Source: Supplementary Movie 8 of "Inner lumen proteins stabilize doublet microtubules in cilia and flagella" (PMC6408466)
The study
The authors use Chlamydomonas mutants lacking the flagellar proteins FAP45, FAP52 or both, and ask what these proteins do in the doublet microtubules (a complete A-tubule with an attached B-tubule) of the axoneme, the flagellar core.

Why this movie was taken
It is one of a set comparing how doublets from wild type and mutants respond to local damage. This one shows a doublet from the fap52 mutant, which has no detectable FAP52. Flagella were demembranated, the axonemes frayed with ATP, and doublets placed on mica in buffer at room temperature. High-speed atomic force microscopy taps the surface with a fine tip; there is no fluorescent marker, and in the usual AFM colour scale brighter means higher. At time 0 the tip was pushed harder at one spot to make a small hole in the B-tubule, then normal imaging resumed. Single panel; printed clock from -1 s to 60 s, about 1 s per frame. Scale bar 80 nm.

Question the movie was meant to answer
What happens to the doublet at and around the damaged spot over the following minute?

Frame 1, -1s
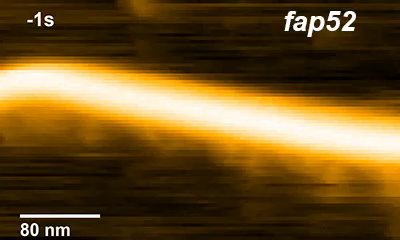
The doublet is intact before the damage: its top surface runs as one continuous high ridge across the mica, gently bent near one end, with no gap along the wall. In the flagellum, nine such doublets form the axoneme's outer ring. Each has a complete A-tubule of 13 protofilaments and a B-tubule of 10 attached to its side, and they carry the dyneins that slide neighbouring doublets to produce bending. Other structural work places FAP45 and FAP52 inside the B-tubule, bound to the inner face of its wall, with FAP52 near the junction with the A-tubule. This doublet lacks FAP52, yet its B-tubule has evidently assembled and survived fraying, so the protein is not needed simply to build a wall that looks continuous at this resolution.

The tip is about to punch out a few tubulins, exposing dimers that have lost neighbours. Tubulin stays in the wall through lateral and longitudinal contacts, and no free tubulin is mentioned in the buffer, so lost subunits probably cannot be replaced. The test is whether the hole stays confined or the surrounding lattice unravels. Individual protofilaments are not resolved, and the low material along one flank is probably residual axonemal protein or adsorbed debris.

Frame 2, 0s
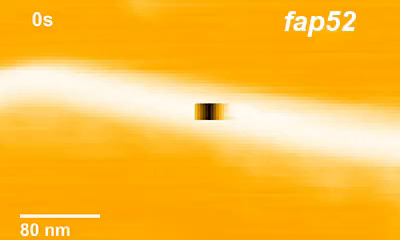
The doublet is being struck at this moment: the tip presses into a short stretch of the upper wall, loading a few tubulin dimers hard enough to break their contacts with neighbours. The struck patch is about 30 nm along the ridge and 15 nm across, roughly four dimers long and three protofilaments wide if the whole area gave way. Its sharp rectangular outline and a reading below the mica record the forced push, so they do not yet show the hole's true size or depth. The apparent rise of the mica is only the height scale stretching to include that push.

Outside the patch, the doublet keeps its course and bend, with a continuous ridge on both sides, so the force has neither snapped nor shifted it. The lattice without FAP52 has therefore not visibly failed at a distance during the blow. Whether dimers bordering the wound stay bound can be judged only once gentle imaging resumes.

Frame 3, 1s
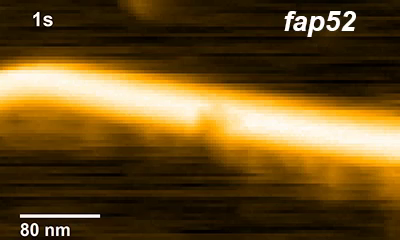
Within about a second of the blow, the doublet has a real wound: tubulin has been lost or pushed in along one flank, leaving a notch roughly 20-35 nm along the axis, or about three to four dimers. The struck patch and the notch match in length, but the notch also opens onto the flank beside that patch. Some protofilaments there have probably given way too, having lost their lateral partners on one side.

The notch floor still stands above the mica and the opposite flank stays nearly continuous, so the doublet is not severed. The surviving side is probably the A-tubule and the damaged side the B-tubule, though no seam is resolved. One notch edge is steep and the other slopes, which could mean loosened or bent-in dimers, or simply tip shape. Farther away the ridge keeps its height and bend, so unravelling has not visibly spread. This is the baseline for judging later growth.

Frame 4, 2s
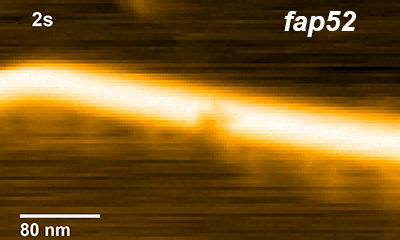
The wound has held over this second: no loss of tubulin beyond the original notch is visible. Its steep edge sits in the same place, the sloping edge has not retreated, and the notch is still about 25-30 nm long measured halfway down its walls. The floor still stands above the mica, and the opposite flank still bridges the gap. The paler mica is a shift in the height scale.

The stability is informative. Bare GDP microtubules, once their ends destabilise, typically shorten by hundreds of nanometres per second, enough to clear much of this field between frames. The exposed protofilament ends here are not peeling that way, probably because their lateral contacts, other inner-wall proteins such as FAP45, or the mica still restrain them. Slow, dimer-by-dimer erosion remains possible, and one second is too short to judge whether lacking FAP52 matters.

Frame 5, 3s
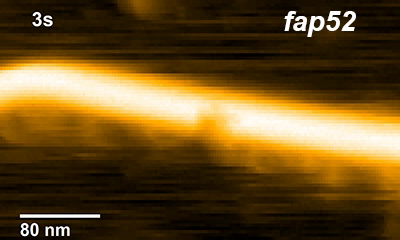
The wound is still confined 3 s after the blow, with no loss of tubulin beyond the original notch. Neither edge has retreated by a measurable amount since 1 s, the floor remains above the mica, and the opposite flank still bridges the gap, so the surviving wall, probably the A-tubule, continues to hold the doublet together. The darker mica below the doublet is only a background shift and does not mean that material has detached.

The sloping edge is the place to watch. Its gentle slope may be wall that the blow bent or loosened, and dimers at a broken protofilament end lack a longitudinal neighbour, so they have fewer bonds to break. If loss begins there, that edge should step back along the axis by about a dimer length (8 nm) or more and stay back. For now the broken ends have held for about 3 s under repeated tapping, so lacking FAP52 has not produced immediate unravelling.

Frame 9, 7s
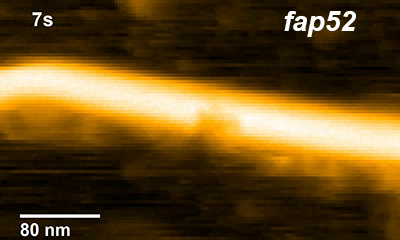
The wall now erodes from one side of the wound. The sloping edge holds until 3 s, then retreats about 8-12 nm between 3 and 6 s, roughly one or two dimers along the axis at about 3 nm per second, and it stays back at 7 s. The retreat is largest low on the damaged flank. Its size and persistence support real loss or sinking of tubulin there. Weakly held dimers bordering the blow probably left first.

The opposite edge has not moved. The asymmetry may reflect tubulin polarity, since the hole exposes a plus end on one side and a minus end on the other, or uneven damage from the blow; repeated tapping could also help remove loosened dimers. At 7 s a small lump appears on the low material along the flank, beyond the eroded edge. It could be a released fragment that has re-adsorbed, or unrelated loose protein. The bridging wall still holds, and this rate is far slower than catastrophic depolymerisation. One doublet cannot show whether missing FAP52 is the cause.

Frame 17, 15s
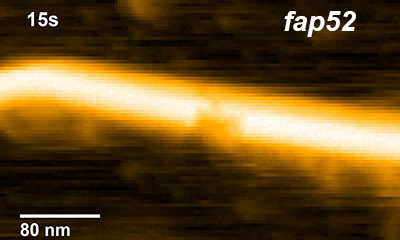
Erosion of the wall has nearly stalled. From 7 to 15 s the retreating edge holds its place to within about 2-3 nm, near one scan line and well under one dimer, and the notch stays about 40 nm long. The opposite edge and the bridging wall are unchanged. The few nanometres per second in the last note was therefore a brief burst, not a steady rate.

A burst followed by a pause suggests that dimers loosened by the blow left first, exposing an edge whose tubulins keep better lateral and longitudinal contacts. Remaining inner proteins such as FAP45 may also brace that edge, though none is visible. Since tapping continues throughout, the tip alone does not readily strip dimers from it. The small lump that arrived on the flank at 7 s stays until 11 s and is gone at 12 s. It was a short-lived visitor, either debris or released protein, and not part of the wall. Even without FAP52, the lattice can hold an open wound for seconds.

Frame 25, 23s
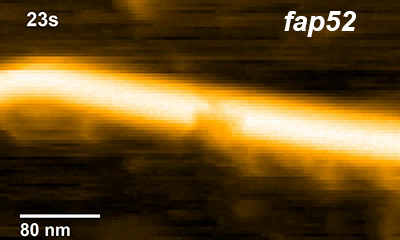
The wound has stopped growing for now: no clear loss of tubulin is visible between 15 and 23 s. The edge that eroded earlier shifts by only a few nanometres from scan to scan, in both directions and less than one dimer length, and it ends no farther back than at 15 s. The steep edge and the bridging wall also hold, and the notch floor is neither deeper nor filled in, so there is no sign of repair, as expected if no free tubulin is present.

The pause has now lasted about 16 s under continued tapping. That fits an early loss of dimers weakened by the blow, leaving an edge held by intact lateral and longitudinal contacts. It does not exclude a rare later loss that restarts erosion once a key dimer leaves. So far, the lattice lacking FAP52 contains the damage locally, though whether it does so less well than wild type cannot be judged here.

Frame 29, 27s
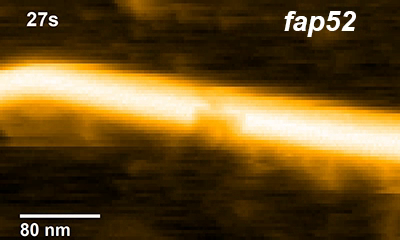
The damaged wall stays in its pause, with no resolvable loss of tubulin between 23 and 27 s. Both notch edges stay within about one dimer length of their earlier positions, the floor is neither deeper nor refilled, and the opposite flank still bridges the gap. Flickering of the low material along the flank follows scan-line background shifts, so it does not show protein detaching.

The once-eroding edge has now moved less than about 8 nm in 20 s, an average below roughly 0.4 nm per second, against a few nanometres per second in the early burst. That slowdown strengthens the view that the first losses were dimers weakened by the blow. The dimers now at the edge are probably held by intact lateral and longitudinal contacts, perhaps helped by remaining inner proteins or the mica. Loss of FAP52 alone has not made this wall unravel continuously, but a rare later loss remains possible.

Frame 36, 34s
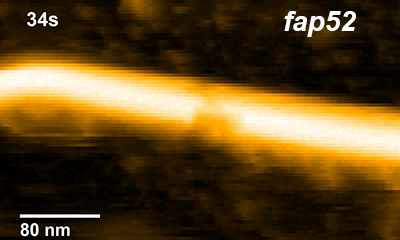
The wound stays local along the axis, but it deepens sideways across the wall in one step. Until 29 s the steep edge still had a short, high tongue of wall reaching toward the bridging flank. At 30 s this tongue becomes shorter and lower, by roughly one dimer length, leaving a shallow dip running farther into the bridge. The drop is well beyond scan-to-scan variation and is present in every scan to 34 s. One or two tubulins at that corner have probably sunk or left, since dimers there lack neighbours on two sides.

The abrupt step after a long pause fits a rare loss event better than continuous erosion. The edge that eroded early remains in place, and the floor is not refilled. The bridge still stands well above the mica, so the surviving wall, probably the A-tubule, keeps the doublet joined. Away from the notch the ridge is unchanged, so the lattice lacking FAP52 still shows no unravelling; the flank material again varies only with the background.

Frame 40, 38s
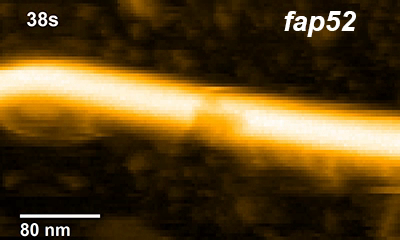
The wound lengthens very slightly: between 34 and 38 s the edge that eroded early steps back by about 3 nm while the steep edge holds, taking the notch from about 43 to 46 nm. This is less than one dimer averaged across the wall and close to one scan line, so it could be a dimer leaving from only one or two protofilaments, and it is not yet secure. The shallow dip running from the notch into the bridging flank persists in every scan. Loss or sinking of one or two dimers at that corner is therefore more credible, and the bridge still joins both halves.

The ridge keeps its height and width on both sides of the wound, with no sign that either half is rolling or settling on the mica. The lattice lacking FAP52 is thus losing tubulin, if at all, in rare small steps at the wound rim, and the wall farther away is not unravelling.

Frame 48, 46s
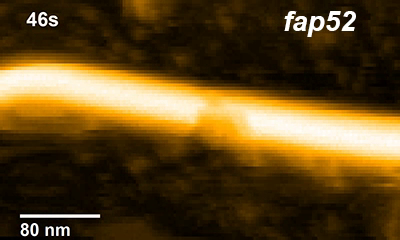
The doublet loses or lowers another piece of wall at the wound rim. Until 42 s a high arm of wall still ran along the bridging flank beside the eroded edge, toward the notch. At 43 s this arm drops in a single scan over roughly 15-20 nm, about two dimers along the axis, and it stays low through 46 s. The drop remains when drift is allowed for. Tubulins there had already lost the neighbours beside them in the early erosion, so they were probably held mainly by the protofilaments on the bridge side. They may have left, or sunk into the tubule.

Low on the damaged flank, the eroded edge also lies several nanometres farther back than at 34 s; a further small shift of both edges together after 42 s is drift. The dip in the bridge persists, but the surviving wall, probably the A-tubule, still joins both halves and the floor is unchanged. Without FAP52, damage therefore still advances at the rim in isolated steps many seconds apart, while the ridge farther away stays high and continuous.

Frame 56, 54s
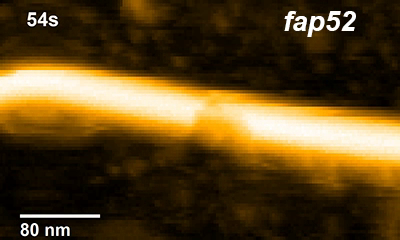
The doublet still contains its wound at 54 s, with no resolvable loss of tubulin along the axis since 46 s. The notch stays about 47 nm long, and the floor is neither deeper nor refilled. The wall beside the eroded edge that dropped at 43 s stays low, as does the dip into the bridge. Both are therefore lasting losses or collapses of a few dimers, and the surviving wall still joins both halves.

The outer margin of the bridging flank varies by only about 2 nm between the two halves, less than one scan line, so there is no good evidence that either half is tilting. The ridge stays high and continuous into the bend, so protofilaments are not unravelling there. After two small steps at its rim, the exposed lattice is holding again without FAP52. Tubulins left at the rim probably keep enough lateral and longitudinal contacts to resist both thermal loss and the continuing taps.

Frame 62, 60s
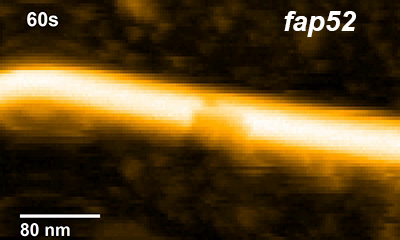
The doublet ends the minute with its wound still local: no clear loss of tubulin along the axis is resolvable between 54 and 60 s, and the surviving wall still joins both halves. The lowered corner and the lowered wall beside the eroded edge have not recovered, and the floor is not refilled, so there is no sign of repair.

Over the whole movie, the notch grew from about 27-33 nm to about 50 nm. Roughly half of that came in a burst at 3-6 s from one side, and the rest came slowly or in small steps later, including the rim losses at 30 and 43 s. This fits early loss of dimers weakened by the blow, then rare losses from a better-bonded rim. FAP52 is therefore not essential for containing this wound for a minute. In the companion movies the wild-type wound also widens in steps and stays local, whereas the double mutant's grows past 300 nm within half a minute. With one doublet of each, this suggests that FAP45 and FAP52 partly cover for each other.

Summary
A doublet's wall is held together by longitudinal and lateral bonds between tubulin dimers, and inner proteins may add support. Here a fap52 doublet, intact at -1 s, was struck at 0 s. By 1-2 s it had lost tubulin, or had it pushed in, along one flank, leaving a notch about 27-33 nm long. A wall strip, probably including the A-tubule, still joined both halves.

The notch held until 3 s. Between 3 and 6 s its sloping edge retreated about 8-12 nm, one or two dimers along the axis, probably as dimers weakened by the blow left. Erosion then almost stopped for more than 20 s. Two later, lasting steps followed at the rim: a corner beside the steep edge dropped at 30 s, and about 15-20 nm of wall beside the eroded edge dropped at 43 s. The notch also crept from about 40 to 50 nm between 7 and 60 s. No refilling was evident. The wall beyond stayed high and continuous, so the lattice contained the wound for a minute without FAP52.

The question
The wound widens modestly, in a burst and then small steps, and stays local; the doublet neither unravels nor breaks. The frames at -1 and 2 s show the intact wall and the fresh notch, those at 3-7 s the main retreat, those at 29-30 and 42-43 s the rim losses, and 60 s the end state. The companion movies help. The wild-type notch held at about 22-30 nm for 10 s, jumped to about 50-60 nm, and ended at about 65-90 nm. The fap45 notch reached about 90-130 nm. The double mutant's gap opened in both directions, past 300 nm within half a minute. This fap52 doublet is thus no worse than the wild-type one, and far from the double mutant. The comparison is suggestive only: one doublet each, with unequal first holes and unknown tapping forces. Protofilaments and the A-B junction are unresolved here, and single-dimer changes are near scan variation.

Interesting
1. The early erosion was one-sided. Plus and minus ends of broken protofilaments may differ in stability, or the blow may have weakened one side more. I am fairly confident of the asymmetry, but not of its cause. Repeat the damage on doublets of known polarity, varying scan direction.

2. Loss came as a burst, a long pause and later isolated steps, and the wild-type wound also grew in steps. Weakened dimers may leave until the edge reaches better-bonded lattice or a bound inner protein. The stepping is fairly secure, but the mechanism is a guess. FAP45 touches FAP52 once every 48 nm along the B-tubule (PMC6994238), so measure stop positions in many doublets at several tapping forces and ask whether they follow that spacing in wild type and lose it in the mutants.

3. The notch floor stayed above the mica at a constant level, and the bridge held despite its dip. The floor could be A-tubule wall, remaining B-tubule or collapsed tubulin. Its persistence is clear, but its identity is not. Compare its height with exposed A-tubules, or image damaged doublets by cryo-electron tomography.

